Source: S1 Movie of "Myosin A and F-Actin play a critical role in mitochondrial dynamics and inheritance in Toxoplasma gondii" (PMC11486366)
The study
Toxoplasma, a parasite that grows inside host cells, has one mitochondrion per cell. The authors ask whether the motor protein Myosin A (MyoA) and actin have a part in its shape and its passage to daughter cells, comparing parasites with and without MyoA.

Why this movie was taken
It is the control for live imaging. The parasites are a MyoA knockout complemented with FLAG-tagged wild-type MyoA, growing in human foreskin fibroblasts at 37°C. They express TdTomato fused to the mitochondrial targeting region of HSP60, which labels the mitochondrion (apparently the orange signal; the grey background looks like transmitted light, though the paper does not state either display). Single panel, 63x oil objective; z-stacks of 13 planes, 0.15 µm apart. The caption gives one frame every 2 min; the printed clock runs from 00:00 to 38:00 over 39 frames, apparently min:s, which would be 1 min per frame, so the true interval is uncertain. No scale bar.

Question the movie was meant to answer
How do the shape and position of the mitochondrion behave over time in living intracellular parasites that have MyoA?

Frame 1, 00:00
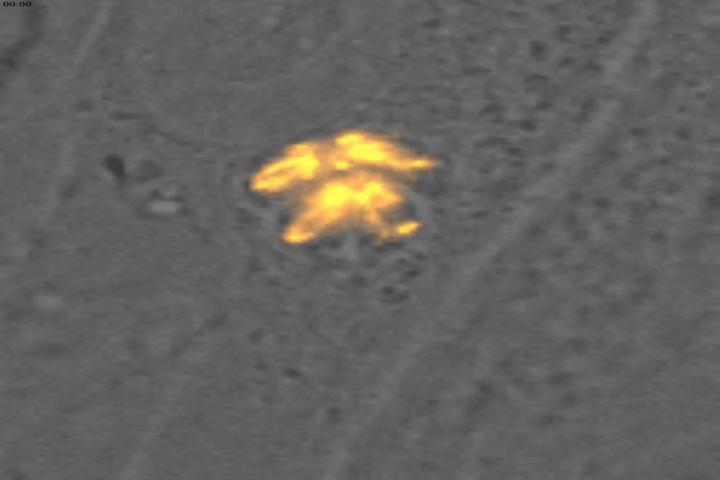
A small group of Toxoplasma tachyzoites is growing inside a vacuole in a fibroblast, each expected to carry a single mitochondrion, which HSP60-TdTomato marks here. In intracellular tachyzoites this organelle usually forms a lasso around the cell periphery, held at membrane contact sites to the inner membrane complex, the flattened sacs beneath the plasma membrane. MyoA works in the narrow space between those two membranes, pulling on actin to drive gliding, invasion and egress. Parasites divide by endodyogeny, building two daughters inside the mother, and in other studies the mitochondrion enters the daughters late. The question is whether MyoA and actin also help shape or deliver it; with MyoA restored, this movie sets the normal baseline.

At the start, the labelled mitochondria form two arched groups, each with two arms meeting near the middle, which fits about four parasites, although cell outlines are too faint to count them. One upper arm shows two roughly parallel strands, possibly the sides of a lasso, while the brightest areas probably combine overlapping mitochondria. The lower pair has a small bright lobe near one tip, joined only by weaker signal. No daughter buds can be identified, so the division stage is unknown.

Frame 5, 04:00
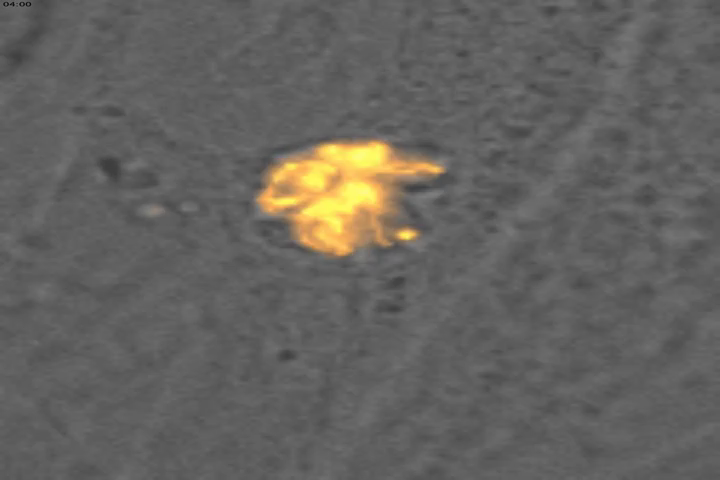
Two of the parasites are probably tilting within the vacuole, so their mitochondria turn from side-on toward end-on. The arm that showed two parallel strands opens into a loop around a dim centre by 01:00, and the neighbouring arm of the other pair does the same by 02:00. Both shorten in projection as they open, and by 04:00 their centres have partly filled. This supports reading the paired strands as sides of a lasso, the dim centre being unlabelled cell interior. The mitochondria could also be changing shape themselves; without clear cell outlines, the two are hard to separate.

The opposite arms stay extended, so the changes are local rather than a shift of the whole group. The small lobe keeps its place but looks separated from its group. It may be detached, or its link may be thin or outside the imaged depth, about 2 µm. No daughter buds are evident, and MyoA's part cannot be judged from this control alone.

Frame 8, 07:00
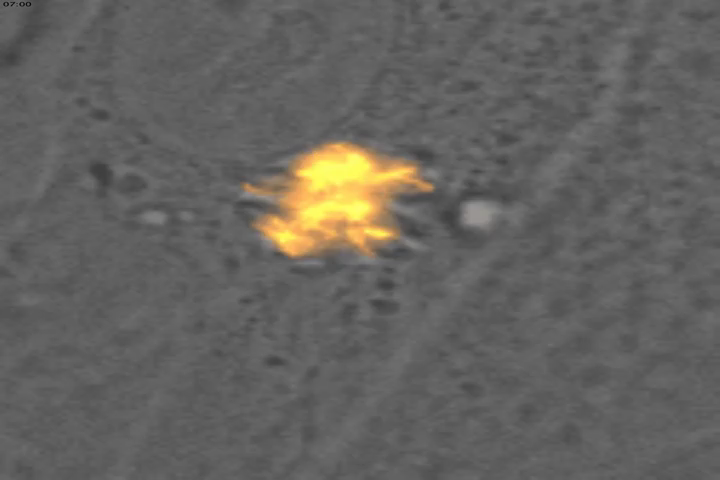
The parasites whose mitochondria had opened into loops are probably swinging back toward a side-on view. By 05:00 the upper loop has closed and its arm no longer projects from the group, while the lower loop narrows but keeps a small dim centre through 06:00. At 06:00 both arms reach outward again: the upper one as a thin strand, the lower one as a tapered arm with hints of paired strands. Both persist at 07:00, the lower arm now shorter and broader, and the opposite upper arm splits into two strands. An arm that disappears and returns within a frame or two favours rocking of whole cells over lasting remodelling of the lasso. The thin strand could also be a mitochondrial extension, though in other live imaging such extensions lasted no more than 30 seconds [PMC5311943]. If cells are rocking, MyoA-actin activity or host-cell movement could drive it; this control cannot say which.

The small lobe stays separate through 06:00, then lengthens and meets the lower group by 07:00, beside a thin strand that had lengthened by 06:00. This weakens the idea that it was detached: a link may have come into the imaged depth, although overlap could look the same. No paired daughter structures are evident, so nothing here indicates mitochondrial delivery to daughters.

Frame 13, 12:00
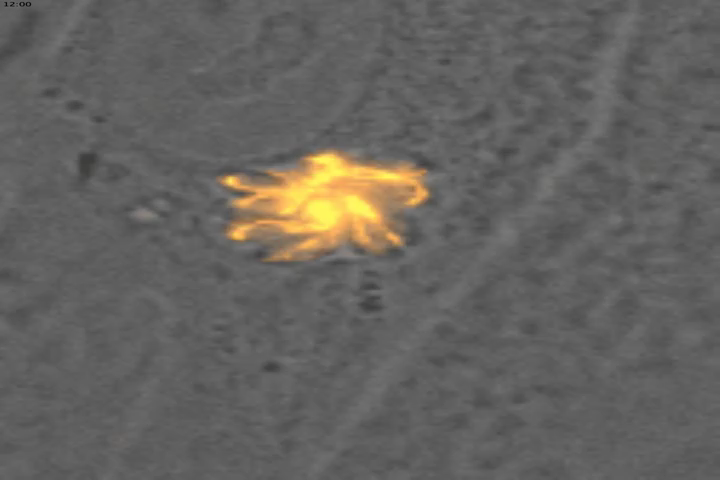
The parasites are probably spreading into a flatter, fanned-out arrangement, so more of each mitochondrion lies side-on within the imaged depth. The lower arm that was short and broad at 07:00 stretches into a taper by 08:00 and resolves into paired strands by 09:00, with another strand beside it. The neighbouring upper arm forks by 10:00, while the opposite upper arm is already forked at 09:00 and ends in a curved hook by 12:00. The opposite lower arm also shows two prongs, so all four arms are forked or paired by 10:00. Strands joined at curved ends fit lassos following the cell poles. Unlike the earlier rocking, this change builds and persists over several frames.

The strands now radiate from a bright centre, as in a rosette, where tachyzoites usually stay joined at their basal ends. The estimate of about four parasites may therefore be too low, although two lasso sides per cell could also supply the paired strands. A third reading is late division, when branches of the mother's mitochondrion enter two nearly complete daughters [PMC7018656]. Four arms forking at much the same time would suit synchronous division, but no daughter outlines are identifiable, so the movie cannot choose. The small lobe has merged into the lower strands, further weakening the idea that it was detached.

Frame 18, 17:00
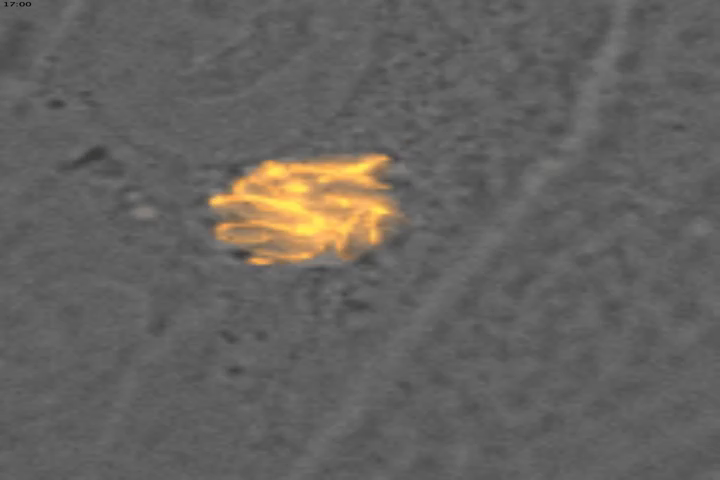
The parasites are probably drawing together and lying more nearly side by side, while their mitochondria keep the lasso form. The radiating strands shorten in projection and become roughly parallel. From 14:00 the lower strands enclose a dim interior, and by 15:00 to 17:00 one forms a long, narrow loop with a rounded end, the clearest lasso so far. At the opposite lower end, two prongs frame another dim area from 15:00. The bright centre breaks up into separate strands, so it was probably overlapping mitochondria rather than one thick mass. The total label shows no matching rise, which fits unstacking better than growth of the organelles. With several loops and strands on both sides, more than four parasites now looks likely, or some of the paired strands mark dividing cells.

The arms change at different times: an upper one shrinks to a short loop by 15:00 and joins the mass by 17:00, while the hook opposite becomes a fork by 16:00. Tilting of individual cells fits this, though local mitochondrial remodelling could contribute. The fanned-out arrangement was therefore a passing one. No daughters can be identified, so mitochondrial inheritance remains untested.

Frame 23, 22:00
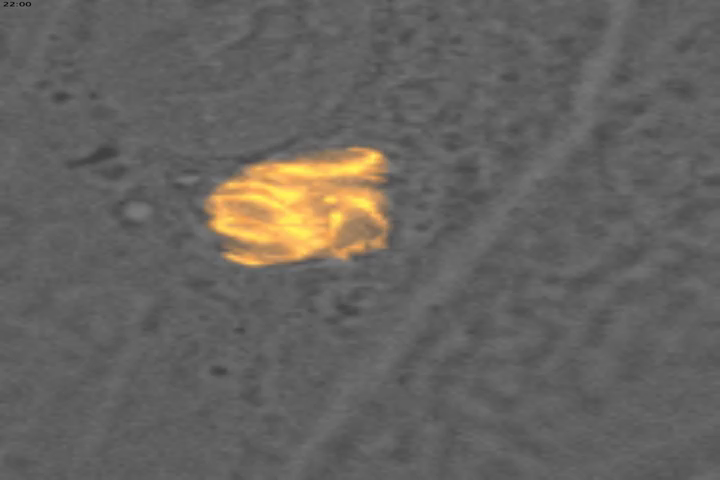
The parasites probably keep turning within the vacuole, one or two at a time, while their mitochondria stay looped around the cell edge. At one end of the group, a faint outline at 18:00 becomes a small, closed loop by 19:00 to 20:00, as expected if a lasso tilts toward end-on or rises into the imaged depth. A separate dim area lies beside this loop, bounded on its other side by a strand nearer the group's centre. By 21:00 the small loop has flattened into a strand and that neighbouring area has widened, and by 22:00 strands nearly enclose it. The wider ring is therefore not simply the small loop enlarging. Two neighbouring mitochondria framing the gap between them explain this most directly, although one lasso seen obliquely, with the small loop belonging to another cell, remains possible.

At the opposite end, the narrow loop gives way to broader ovals by 21:00 to 22:00, while the upper fork changes more slowly into a hook. Such uneven timing again favours movement of individual cells, although mitochondrial bending could contribute. The rings resemble the peripheral lasso more than daughter structures, so inheritance is still not seen.

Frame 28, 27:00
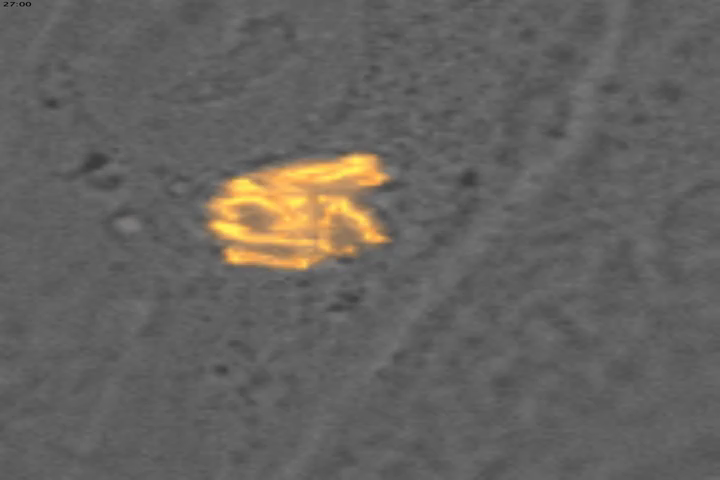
The parasites probably turn less now, and their mitochondria hold the peripheral lasso form even as its outline flexes. One oval loop persists throughout with a clear, dim interior, while the strand beside it separates into a narrow loop by 24:00 and remains a distinct, flattened band at 27:00. The bright overlap between cells also thins into separate strands, so neighbouring mitochondria are probably less stacked in depth.

At the opposite end, the wide ring gapes at 23:00, narrows by 25:00, then reopens and forms an almost closed, pointed loop by 27:00. A gap now separates it from the upper arm, whose hook has flattened into a thick band. The upper arm is therefore not one side of the ring, but this does not show whether the ring itself is one lasso or strands from two cells. Its reversible narrowing fits rocking of one cell, two cells shifting against each other, or flexing of the mitochondrion.

At least four mitochondrial units are distinguishable, but no daughters are, so this stretch shows shape maintenance with MyoA present, not inheritance.

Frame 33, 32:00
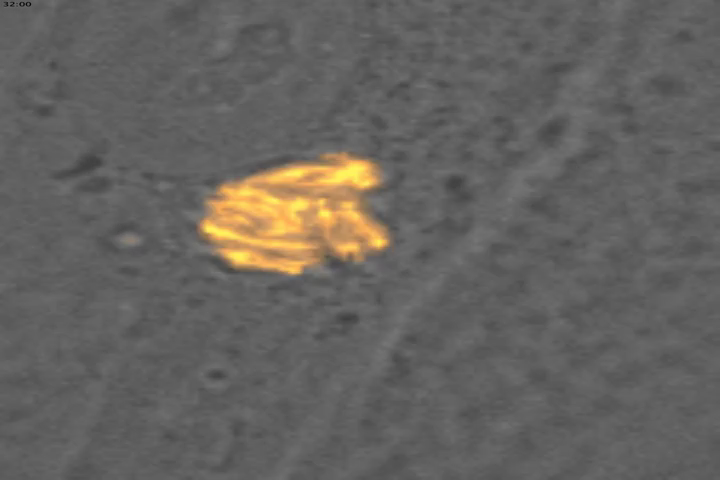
The parasites probably keep rolling or tilting in place, so each lasso is seen from a changing angle while the group stays together. The oval loop that looked stable at 27:00 narrows by 29:00, and by 30:00 to 32:00 its interior is crossed by layered strands. A lasso turning edge-on would do this, as would part of it or a neighbour's mitochondrion entering the imaged depth. The long strands below it stay nearly parallel, so their cells seem to turn less.

At the opposite end, the wide, pointed loop becomes a small ring with a pointed extension outside it at 28:00, flattens into a band by 30:00, then reopens at 31:00 as a smooth, closed oval. Regaining a closed outline within a frame or so fits reorientation of an intact lasso. The ring and extension at 28:00 could equally be two mitochondria that line up again, and flexing remains possible. Ragged edges across the whole group at 32:00 probably reflect movement during the z-stack rather than fragmentation. No daughters or mitochondrial delivery are identifiable.

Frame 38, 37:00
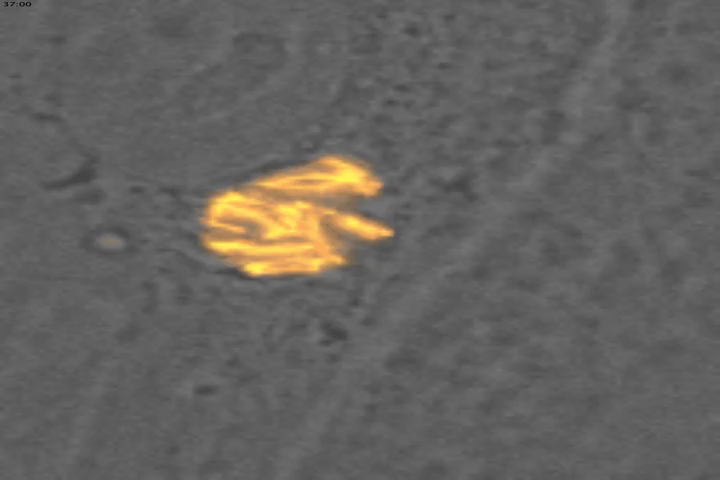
The parasite, or pair of parasites, at the more mobile end keeps turning, and its mitochondrial ring no longer reads clearly as one lasso. The ring is still closed at 33:00, but by 34:00 its outer end has opened into two prongs. These separate until, at 37:00, one stands alone as a tapered arm and the other lies against the lower strands. A lasso whose curved end tilts out of the imaged depth could do this, but so could two neighbouring mitochondria moving apart. A break in the organelle is possible but not shown.

Elsewhere, the upper mitochondrion keeps its narrow, paired strands, and the oval loop opposite regains a dim interior from 34:00 before a strand crosses it again at 37:00. The ragged edges smooth out after 32:00, supporting motion rather than fragmentation. No daughters are identifiable, so with MyoA present the movie still shows mobile, mostly looped mitochondria, but not inheritance.

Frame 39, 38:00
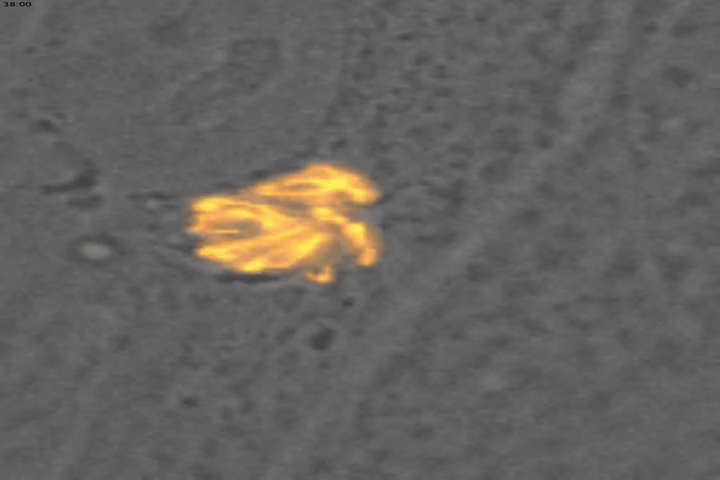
The parasites turn together in this last frame, not only at the mobile end, and the mitochondria change outline across the whole group, more than in any step since the first minutes. The tapered arm that stood out at 37:00 bends toward the lower strands, which swing from nearly parallel to slanting in toward the group's centre, while a small hook appears at their end. Arm and hook partly frame a dim area without closing it. A tilt of the whole group or vacuole would explain changes this widespread after allowing for drift. One lasso coming back into view, two neighbouring mitochondria, or local bending could each explain the arm itself.

The upper mitochondrion keeps its paired strands, and the oval loop opposite still surrounds a dim interior. The strand crossing it at 37:00 is replaced by a short, straight streak too thin to identify with confidence as mitochondrion.

Over the movie, parasites with MyoA keep mostly looped mitochondria that change outline quickly, often reversibly, probably through cell turning with some flexing. No daughters are identifiable, so inheritance is untested here, and MyoA's contribution needs the knockout for comparison.

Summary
Each Toxoplasma tachyzoite has one mitochondrion, usually a lasso held against the inner membrane complex by contact sites, so cell turning and mitochondrial bending both change its projected outline. HSP60-TdTomato shows a compact group of at least four mitochondrial units here, in parasites with MyoA restored. At 00:00 they form two arched groups. Two arms at one end open into loops by 01:00 to 02:00, shorten by 04:00 and extend again by 06:00, which probably reflects rocking of whole parasites. All four arms are forked or paired by 10:00 and the strands fan out by 12:00, then draw together and lie nearly parallel by 17:00, when a long, narrow loop is clear. From 18:00 the other end of the group changes more. A small loop there flattens as a neighbouring gap widens into a ring by 22:00; the ring narrows, flattens at 30:00, closes again at 31:00 and opens into prongs by 34:00. At 38:00 strands across the whole group shift together. The oval loop at the end that moved first now changes less, though strands sometimes cross it. No daughters are identifiable, so the cell-cycle stage is unknown.

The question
The movie answers it partly. With MyoA present, the mitochondria are mostly looped or paired-stranded, consistent with peripheral lassos (clearest for the narrow loop at 15:00 to 17:00 and the oval loop at 23:00 to 27:00). Their outlines and positions change from frame to frame, often reversibly (01:00 to 06:00; 27:00 to 31:00), with no convincing fragmentation. The movie cannot cleanly separate mitochondrial movement from parasite turning: cell outlines are faint, the imaged depth is about 2 µm and neighbours overlap. Earlier live imaging of intracellular tachyzoites met the same difficulty, because parasites kept moving in depth [PMC5311943]. Position within each cell therefore remains unmeasured. Rates are uncertain too: the printed clock advances one minute per frame here and also in a companion control captioned at 10 min per frame, so it may simply count frames. Inheritance is not seen. MyoA's contribution needs a matched knockout; the companion knockout movie has fewer parasites and a different printed clock, and its mitochondria also change outline, so rates cannot be compared directly.

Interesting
1. The more mobile end of the group switches. Loops open and arms swing at one end early (00:00 to 08:00), but after 18:00 the other end changes by about 30% more per frame on average, in 16 of 20 steps. A switch argues against one end being permanently looser, and suggests that tethering or room in the vacuole changes as cells rearrange. I am moderately sure of the switch, but not of its cause. Marking the inner membrane complex and the actin network joining parasites, then tracking cells in 3D, would test it.

2. The fan at 12:00 gives way to nearly parallel strands by 17:00. Rosette-like packing may be readily reversible, through parasite movement or host-cell pressure. I am fairly sure of the rearrangement, but unsure whether it was a true rosette. Cell-outline and vacuole-membrane markers, with host contractility inhibited or parasite actin depleted, could separate these causes.

3. The four arms fork or pair at much the same time (07:00 to 10:00). These could be lasso sides coming into view, more parasites than first appear, or late division, when branches of the mother's mitochondrion enter two daughters [PMC7018656]. My confidence in division is low, because no daughter outlines are visible and the true interval is uncertain. A daughter-bud marker with deeper stacks, followed through a full division, would decide.

